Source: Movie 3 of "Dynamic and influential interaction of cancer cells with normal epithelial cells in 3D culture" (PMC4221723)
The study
The authors grow human breast cancer cells (MDA-MB-231, an aggressive basal-type line) in a 3D gel of reconstituted basement membrane (Geltrex), alone or mixed with normal epithelial cells, and use time-lapse microscopy to follow how the cells behave.

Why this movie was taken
It is part of the basic description of the cancer cells cultured alone in 3D, before any normal cells are added. All cells are MDA-MB-231 labelled with GFP (green); there is no second cell type and no drug treatment. Cultures were generally grown for 7-12 days; the exact day of filming is not stated. One panel, spinning disc confocal, a single focal plane, so material above or below it looks blurred and may enter or leave focus. Images were taken every minute; the printed clock (h:min:s) runs from 0:00:00 to 14:58:00, while the caption gives 14 h 53 min. About half of the file's 900 frames are distinct. Scale bar 70 µm.

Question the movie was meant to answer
What do single cells and groups of cells do in the gel over about 15 h, in shape, position and grouping?

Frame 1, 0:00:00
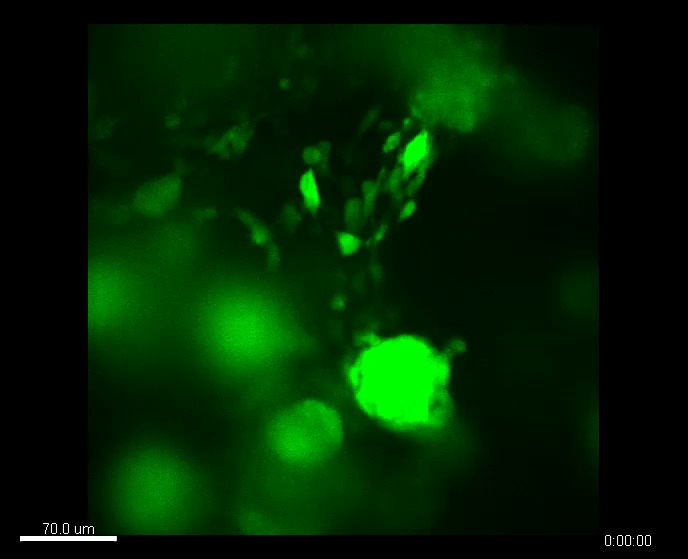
MDA-MB-231 cells are living in a soft laminin- and collagen IV-rich gel, where each cell can grip the matrix, squeeze or digest a path through it, or hold on to its neighbours. From other work, this basal-type line is mesenchymal: it makes little or no E-cadherin and moves readily as single cells, using integrins, actomyosin contraction and matrix proteases. Its groups therefore probably hold together by weaker contacts and shared matrix rather than by firm epithelial junctions. GFP only marks the cells, so brightness reflects expression, cell thickness and focus, not activity.

The population is already in two states. Some cells have formed compact, rounded aggregates, including one about 70 µm across, surely many cells, with small protrusions or attached cells roughening its edge; saturation hides its interior. The diffuse glows are probably similar aggregates outside the focal plane. Other cells are single or loosely chained, many of them spindle-shaped and 10–25 µm long, with tapered ends suggesting polarised, matrix-gripping cells. Many lie along a common axis between this aggregate and a blurred mass above it, perhaps following a shared track or tension in the gel.

One frame cannot show whether these cells are leaving aggregates, joining them or travelling between them; the next 15 h test that.

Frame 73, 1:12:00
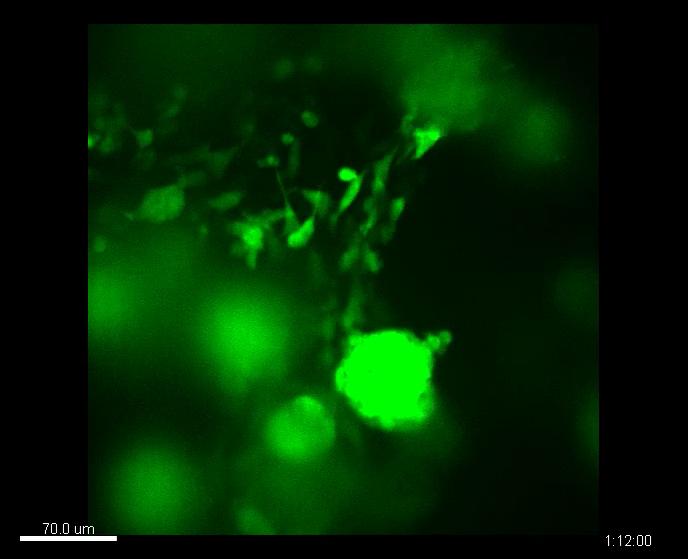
The single cells are actively remodelling themselves and their contacts within minutes, while the large aggregate keeps its integrity. Loose cells between the aggregate and the blurred mass alternate between rounded and stretched shapes. By about 0:48 several line up end to end in a curved chain, which has separated by 1:12, leaving one cell with a thin process roughly 30 µm long. This could be a leading protrusion or a tail still stuck to matrix or a neighbour. Such quick joining and parting fits the weak contacts suggested earlier. Nearby, other cells gather into a small irregular cluster.

The large aggregate shifts about 10 µm with its attached edge cells, and its outline becomes smoother. The neighbouring aggregate moves less and the blurred ones hardly at all, so stage drift alone is unlikely. Dim cells now form a nearly continuous strand to its top; they may be pulling on it directly or through the gel. Net traffic into or out of the aggregate is still unresolved.

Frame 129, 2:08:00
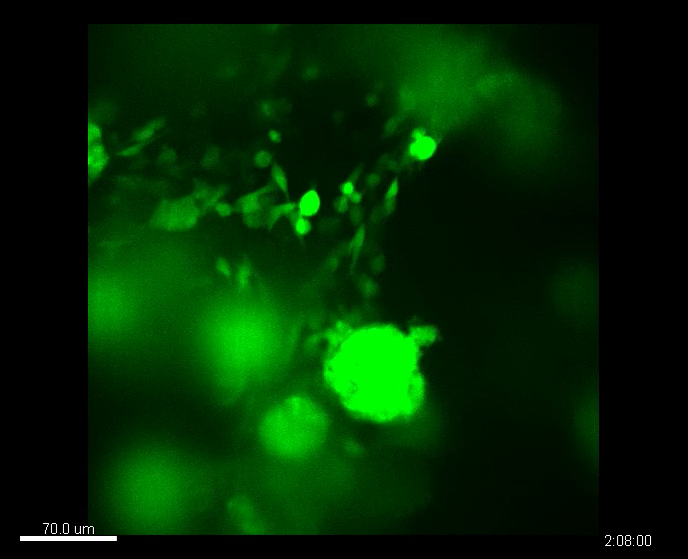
The loose cells keep switching between elongated and rounded forms without visibly dividing. One strongly GFP-positive cell rounds to about 15 µm by 1:32, stays round until about 1:48, narrows to a pointed oval by 2:00 and is broader again at 2:08. This could be temporary loss of matrix grip with cortical actomyosin contraction, or mitotic rounding. The small cell now below it is not clear evidence of a daughter, because a neighbour already lay there before it elongated.

The cell with the long process probably used it as a leading protrusion: its body advances toward the tip by about 30 µm over the interval, then shortens into a spindle. The nearby irregular cluster loosens into separate cells, again fitting weak contacts.

A second, granular aggregate enters at the field's edge from about 1:40, with spindle cells ahead of it, and reaches about 10 µm into view by 2:08. The large aggregate stays intact and shifts slightly, but its upper border frays as the strand reaching it breaks up. Strand cells may be joining it, edge cells may be loosening, or cells may have left focus; net traffic remains unresolved.

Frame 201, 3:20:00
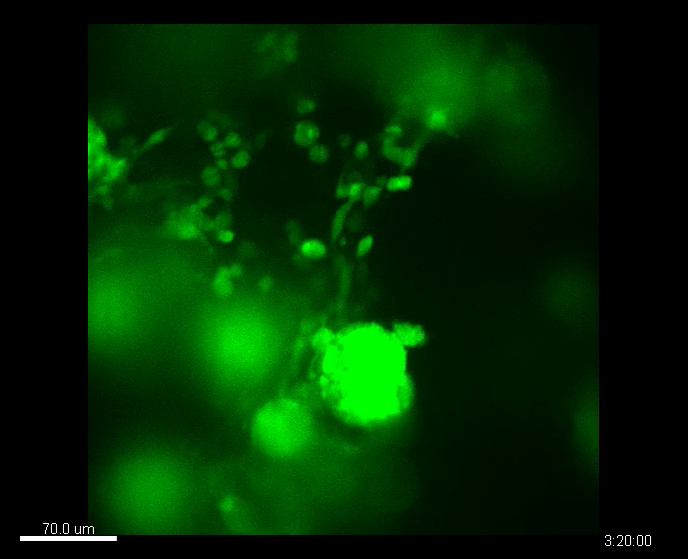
The loose cells are rebuilding a bridge between the large aggregate and the blurred mass. From about 2:56 elongated cells line up end to end at the aggregate's upper border, and by 3:20 a nearly continuous strand runs upward. Re-forming within about an hour of fraying suggests a persistent route, perhaps a matrix track or tension line, with cells as temporary occupants. No cell is clearly seen entering or leaving the aggregate.

Away from the strand, more cells are now rounded, probably with less grip or alignment, though others may have entered focus. The strongly GFP-positive cell probably rounds again at 2:20, becomes angular by 2:44 and compact by 2:56 without clear daughters, favouring reversible contraction over mitosis. Below, two spiky cells touch, compact together by 3:08, then partly loosen.

The large aggregate and its smaller neighbour shift sideways together by about 6–9 µm, while the aggregate at the field's edge advances about 15 µm the opposite way, so the aggregates are converging. A blurred mass below stays fixed, which rules out stage drift; pulling through cells or gel is plausible. Rounded cells become distinct along the large aggregate's side facing its neighbour, suggesting a loosely packed rim.

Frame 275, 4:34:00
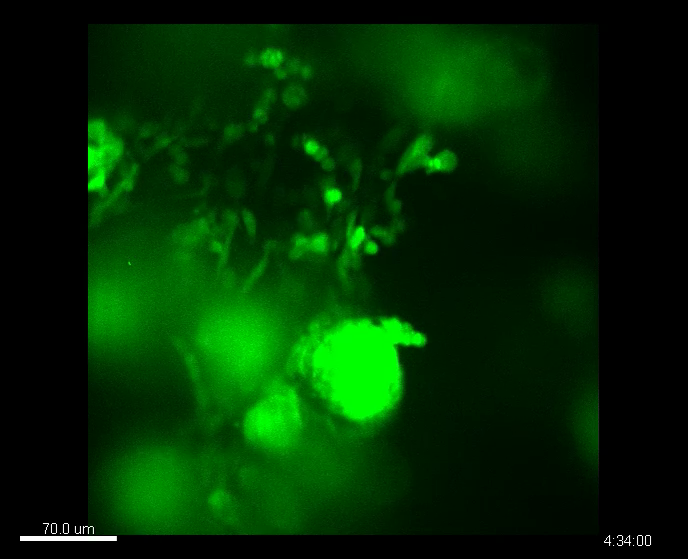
The bridge comes apart because its cells change shape, then partly refills, which supports a lasting route with changing occupants. It is still continuous at 3:32, but by 3:44 its upper cells have rounded into separate bodies, probably by releasing matrix and contracting their cortex. Two strongly GFP-positive cells, apart at 3:44, touch by 3:56 and remain paired at 4:08, so this is an encounter rather than a division. From 4:08 spindle cells line up again, yet at 4:34 the strand thins out before reaching the aggregate.

Away from the bridge the trend reverses: many cells that were rounded at 3:20 give way to spindles by 4:34, suggesting renewed grip, though focus changes may contribute. A smooth oval body near the field-edge aggregate, about 33 µm long at the start, shrinks and dims as spindles appear beside it; a small cluster may be dispersing, or it may be leaving focus.

The large aggregate shifts about 6 µm while the tip of its attached cell group barely moves. That group stretches from a compact knob into a beaded, finger-like row, probably anchored in the gel or crawling outward. None of its cells visibly detaches. The smaller neighbour shifts too and becomes angular, consistent with local pulling.

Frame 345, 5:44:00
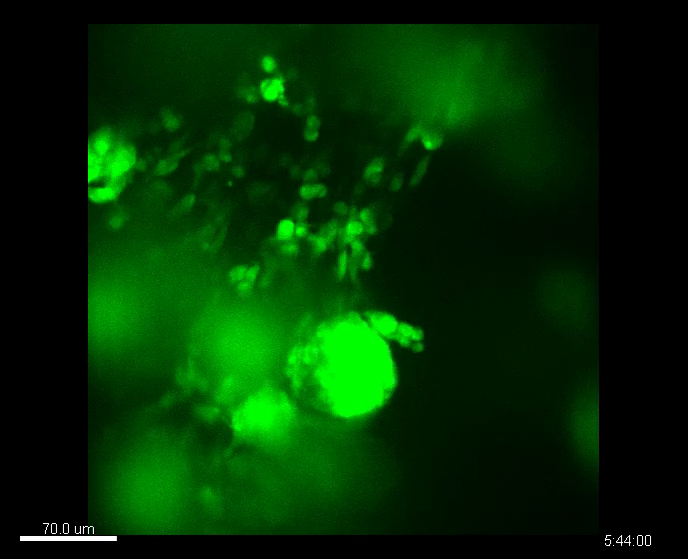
The loose cells pass through another cycle of gathering and loosening, which again fits weak contacts. A beaded chain moves down into cells at the middle of the bridge by 4:56, they form a compact cluster by 5:08, and from about 5:16 they part into rounded and short spindle cells. Below, a lobed group appears by 5:44 where one oval cell lay at 5:32; neighbours probably joined it, although cells entering focus cannot be excluded. Dim cells extend the bridge toward the large aggregate from 5:08, but none clearly enters.

Two cells near the upper blurred mass compact together and move about 15 µm to its edge by 4:56. They trail a long process; a separate spindle lies there by 5:20, possibly a follower.

The finger-like row keeps its tip in place as the large aggregate shifts about 5 µm away, and a cleft opens between them. This favours anchorage over outward crawling. The smaller neighbour's border frays, with cells now visible beside it, through loosening or a focus change.

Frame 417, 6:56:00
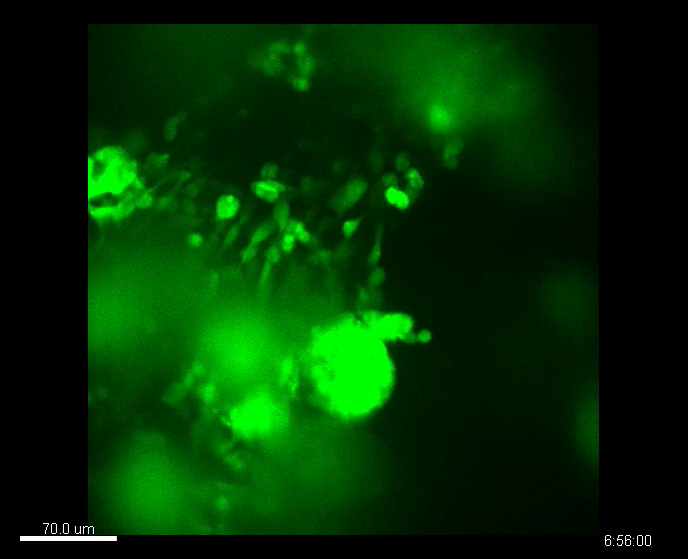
One cell now separates from the large aggregate's attached finger-like row, the first detachment caught here. The tip cell rounds and parts by 6:08 as the rest of the row shortens into a compact knob; it stays within about 10 µm of the old tip and has nearly regained contact at 6:56. The row probably contracted away from it, so this is loose tethering rather than escape. On the opposite side, loosely packed rim cells become separated from the aggregate by a gap, through loosening or a focus change.

The central bridge cluster disperses. From 6:08 long spindles align toward the blurred mass beside the aggregate, suggesting strong matrix grip along shared tension. Another strand reaches the aggregate's top by 6:56, displaced sideways, so the route is broader than one fixed track. A rounded group of several cells persists from 6:08 to 6:44, longer than earlier clusters.

A strongly GFP-positive cell is round at 6:32, irregular by 6:34 and compact again at 6:44. Close beside it, two touching cells, one rounded and one spindle-shaped, contract into a much brighter two-lobed body between 6:52 and 6:54. Both lobes were probably already separate cells, so contact fits better than division, and the jump in brightness fits cells becoming thicker as they contract.

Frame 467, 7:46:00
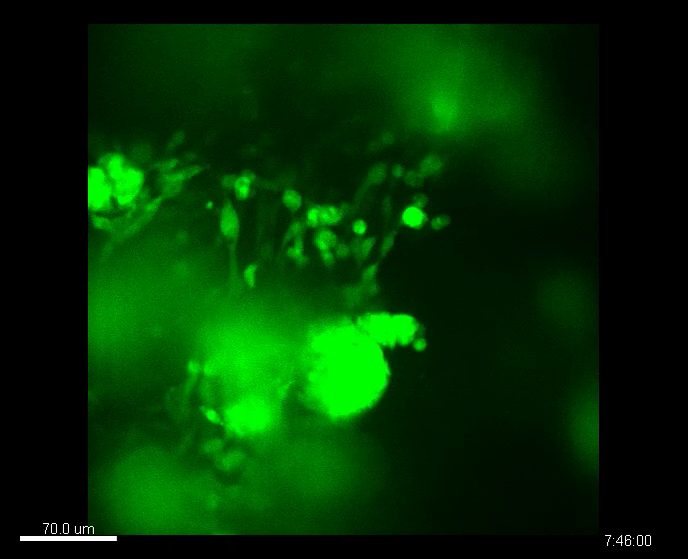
The detached tip cell rejoins its group: it touches the knob again by about 7:12 and stays attached while the large aggregate shifts about 4 µm away. This supports loose tethering rather than escape. The two-lobed, strongly GFP-positive body compacts instead of separating: its lobes merge into one oval outline by 7:20 and a round one about 16 µm across by 7:38. This is the reverse of a division and fits two touching cells drawing tightly together, although their shared border is hidden by saturation.

Loose cells are not changing shape in step. At the bridge centre, spindles pointing toward the blurred mass give way to a cluster of rounded cells by 7:46, probably as their matrix grip weakens. Nearby, a previously rounded cell stretches and by 7:38 bears a process about 35 µm long toward that mass, apparently formed within ten minutes; a second cell could contribute to it.

Beside the aggregate at the field's edge, spindles lengthen into a fan, suggesting local traction, though their direction of travel is unclear. A small group at the top moves roughly 15 µm together before leaving view, so weakly attached cells can travel collectively.

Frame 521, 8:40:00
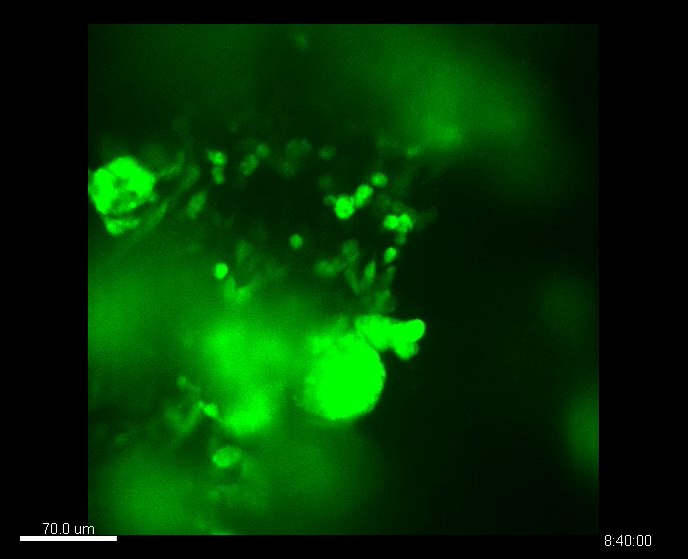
The loose cells sort into two bands and largely vacate the gel between them, through movement and regrouping, though some may have left focus. The cell with the long process again used it as a leading protrusion: its body moves toward the blurred mass beside the large aggregate from 8:04, trailing a thin tail. By 8:14 it has probably met a rounded neighbour, forming a compact pair by 8:22 that then loosens. The central cluster compacts by 8:04 and opens into a short chain of rounded cells by 8:40. Meanwhile spindles crowd above the large aggregate, but none clearly enters.

The returned tip cell loses its separate outline in the knob by about 8:10; the knob then becomes two-lobed, so its cells still rearrange while attached.

At the field's edge, the lobed aggregate advances several micrometres further in and now shows nearly its whole outline, which makes it look rounder; its fan becomes sparser.

The strongly GFP-positive body, round until 8:04, turns irregular, and two smaller bodies occupy its place by 8:40. The two cells that drew together earlier have probably parted again, though fragmentation or adjacent cells could explain this.

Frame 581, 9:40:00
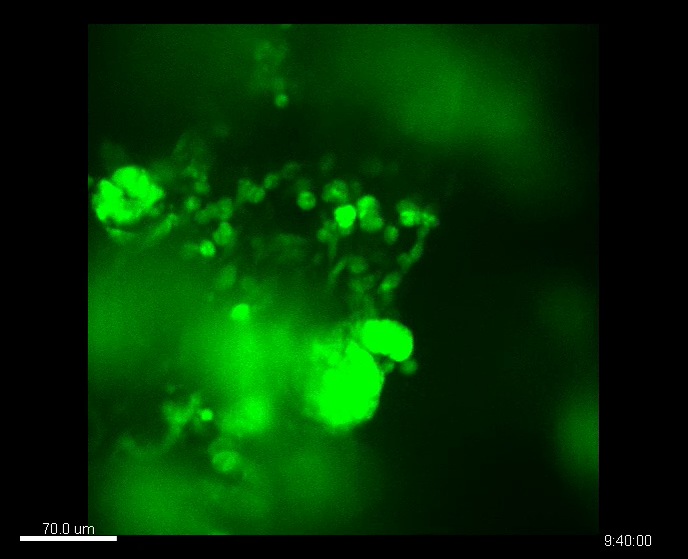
Weakly attached cells now travel collectively over a longer distance than before. A group of several cells appears beside the upper blurred mass at 8:50, compacts by 9:00 and moves about 60 µm to the central cluster by 9:40. It covers most of this distance before 9:20, then slows as it meets the other cells. Its lobes rearrange without the group scattering, so short-lived contacts are probably enough to hold it together while some members grip the matrix.

A strongly GFP-positive single cell moves about 20 µm while staying round, so travel does not always require a spindle shape; weak-adhesion squeezing or being pulled by the gel could explain this.

The two bands reconnect. Rounded cells form a beaded row toward the field-edge aggregate, whose surface is deeply notched as it creeps about 4 µm further in. Others line up from 9:30 toward the large aggregate, rebuilding the bridge along its outer side.

The knob shortens into a smooth bean, probably by contraction, leaving a dim cell at its margin by 9:40; whether this cell was expelled or came into focus is unclear.

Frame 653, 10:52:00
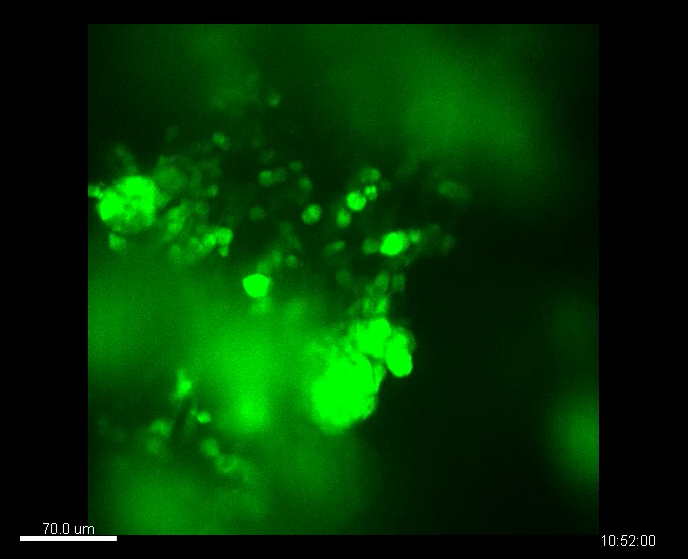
The attached knob reverses its contraction. It remains bean-shaped at 9:52, stretches into a bent finger along the large aggregate's flank by 10:28, then becomes two deeply notched lobes by 10:52. Its cells probably slide past one another while staying attached. The dim marginal cell stands slightly apart at 10:04, looks spiky beside the tip at 10:16 and is indistinct by 10:28; it may have rejoined or left focus.

Spindles fan out from the field-edge aggregate around 10:04–10:16, but rounded clusters replace them by 10:52, suggesting another brief spell of matrix grip. The central group that travelled together scatters, so its cohesion was temporary. A second strongly GFP-positive cell appears beside the first between 9:48 and 9:50, where a dimmer cell of the adjacent group lay, and is about 30 µm away by 10:04. The first cell stays whole throughout, so this is a neighbour rounding up and thickening, not a division.

Beside the blurred mass, another strongly GFP-positive cell lingers, flattens by 10:40, then advances about 20 µm by 10:52 along a dim process, either its own protrusion or a neighbour. Cells still crowd above the knob; none clearly enters.

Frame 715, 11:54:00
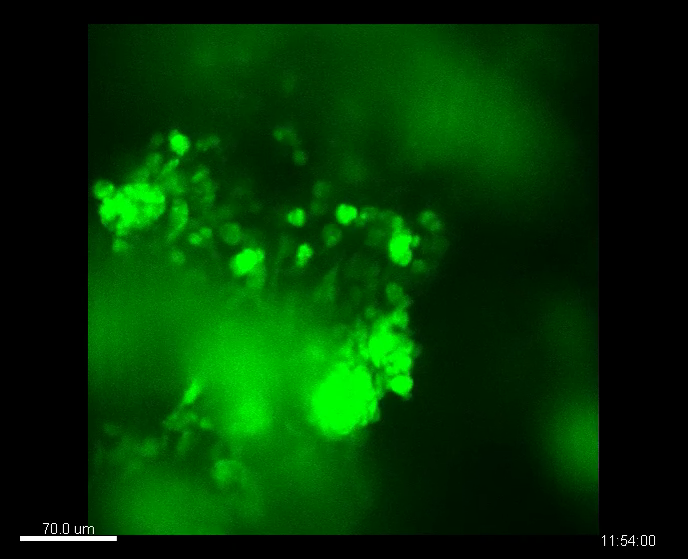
The cells attached to the large aggregate's flank shift from tight packing to a loose, grape-like group without dispersing. Their two smooth lobes open clefts by 11:12. A column of cells rises from the group's top by 11:24, and separate rounded bodies line its border by 11:54. Contraction across the group probably relaxed and weak contacts slid, although a small focus change could also reveal cell outlines. Strand cells touching the top may have been incorporated, the best candidate so far for joining, but outward sliding would look similar. The field-edge aggregate also becomes more granular.

The strongly GFP-positive cell beside the blurred mass moves about 18 µm away from it while remaining compact, nearly half of this by 11:02. A smaller cell touches it by 11:24, and the pair becomes one lobed body by 11:44. A row of rounded cells nearly reaches it at 11:32, then breaks up. Meanwhile dim spindles fan out from the mass's upper border, so gripping and rounded cells coexist within the same small region.

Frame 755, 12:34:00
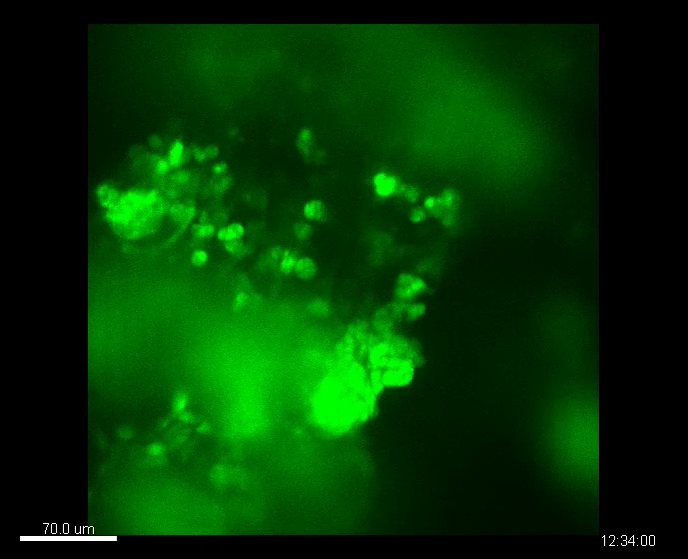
The group attached to the large aggregate now sheds several cells together, the clearest departure so far. Its upper column becomes spiky by 12:08 and bulges upward at 12:14. By 12:20 a compact cluster stands clear, and it ends about 15–20 µm higher, trailed by one or two cells, as the remaining group squats back against the aggregate. Cells gripping the matrix ahead while the group contracts behind could break weak contacts this way. The column noted at 11:54 was therefore probably outward sliding rather than joining, though dim cells still span the gap and the cluster may return like the earlier tip cell.

One strongly GFP-positive cell travels about 35 µm toward the upper blurred mass while staying mostly rounded, again showing that travel needs no spindle shape. Another strongly GFP-positive body, lobed until 12:28, becomes several smaller lobes by 12:34; loosening of a cell pair seems likelier than division. Beside the field-edge aggregate, a thin, curved cell hugs its flank while rounded neighbours gather, so gripping and rounded cells still coexist.

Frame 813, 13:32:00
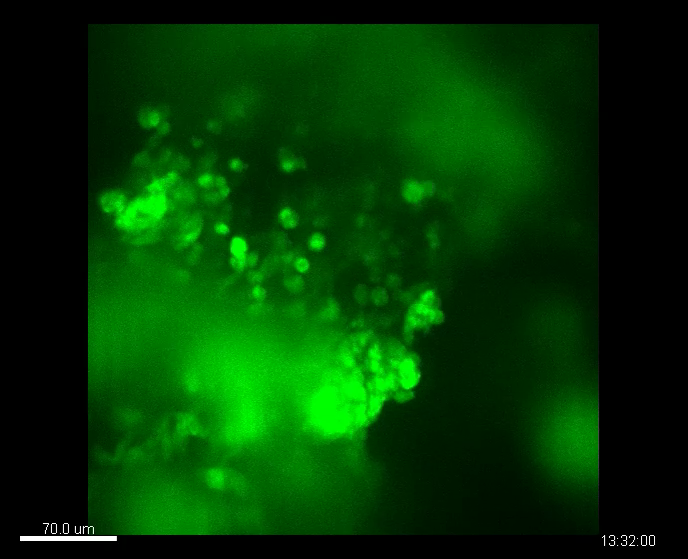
Loose cells now appear to join an aggregate, the clearest case so far. A strongly GFP-positive cell above the field-edge aggregate, with a dimmer neighbour, moves about 12 µm toward it, meets its margin by 12:50 and by 13:02 merges into a continuous lobe, with a small knob still projecting at 13:20. Overlap in depth cannot be excluded. The thin curved cell there shortens and thickens by 12:52, consistent with retraction, and a small rounded group above comes into focus by 13:12 and moves about 15 µm toward the aggregate.

The cluster shed from the large aggregate's flank stays together for the next hour but does not escape. It gathers in its trailing cells by 12:52–13:04 while moving about 10 µm outward, then drifts back, leaving only a narrow gap at 13:32. As with the tip cell, local tethering or gel recoil probably limits departure. The flank group loosens further into separate rounded bodies without scattering, fitting weak contacts.

Most loose cells in the middle now stay rounded as they change places, while cells in the lower strand lengthen into spindles, so grip still varies locally. The lobed, strongly GFP-positive group opens into an arched chain by 12:52 and compacts again by 13:04, favouring reversible loosening over division. It dims as its neighbours fade, probably leaving focus.

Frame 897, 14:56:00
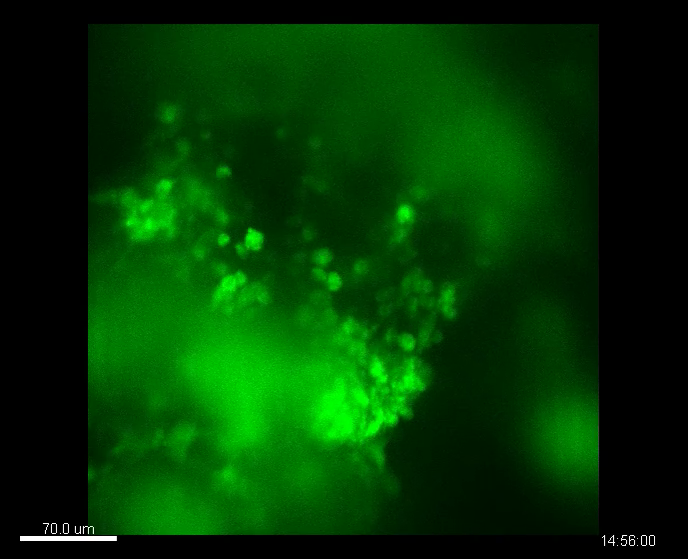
The large aggregate's margin opens up instead of closing again. The shed cluster elongates by 14:00 and ends about 15 µm further out, so the earlier recoil did not hold it. It is still not clearly free, because loose rounded cells span the gap by 14:42. The flank group separates into many small bodies, with short processes below the aggregate. Both in-focus aggregates become more granular and dimmer, so loosening is likely, though a small focus change could exaggerate it.

The bridge also re-forms: from 14:28 to 14:42 rounded cells line up from the flank group toward the central pair, though none clearly joins. Below that, a process about 35 µm long stretches between loose cells at 13:46–14:00, then shortens, again consistent with temporary grip. One cell, round for over an hour, is knobbly by 14:56; blebbing, cell contact or division could explain this.

Over 15 h, cells repeatedly gather, travel and part around lasting aggregates with changeable margins, probably through weak contacts and changing matrix grip.

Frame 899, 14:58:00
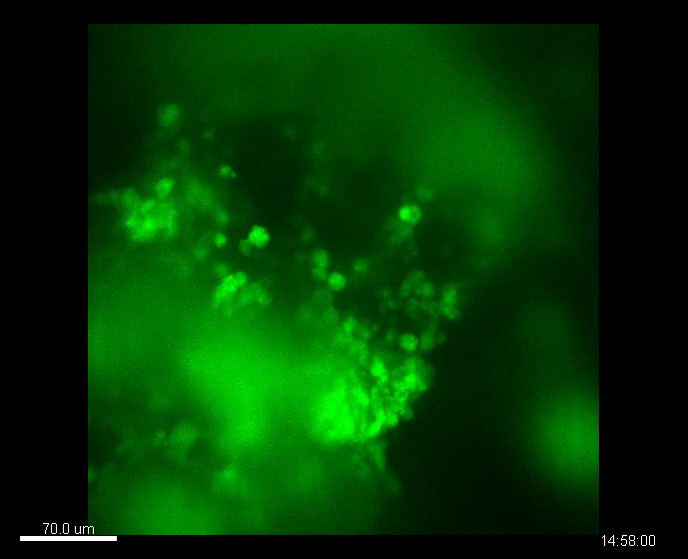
In these last two minutes the aggregates and their loosened margins hold their arrangement, while individual loose cells still change shape. This separates two paces: cell surfaces remodel within minutes, but groups rearrange over tens of minutes to hours.

The knobbly cell near the field-edge aggregate loses its distinct knob, becomes rounder with a scalloped edge and shifts about 4 µm. Such quick reversal favours blebbing, in which cortical contraction pushes out membrane that is then drawn back, over division. The small dim neighbour keeps its place, so it does not look like a new daughter.

The strongly GFP-positive cell beside the upper blurred mass widens from roughly 12 to 15 µm into a round body, bright on one side and dimmer on the other, as the material below it fades. It may have drawn in a tail or overlapped a neighbour, though a small focus change could contribute. The shed cluster neither rejoins nor breaks free, so its fate remains open.

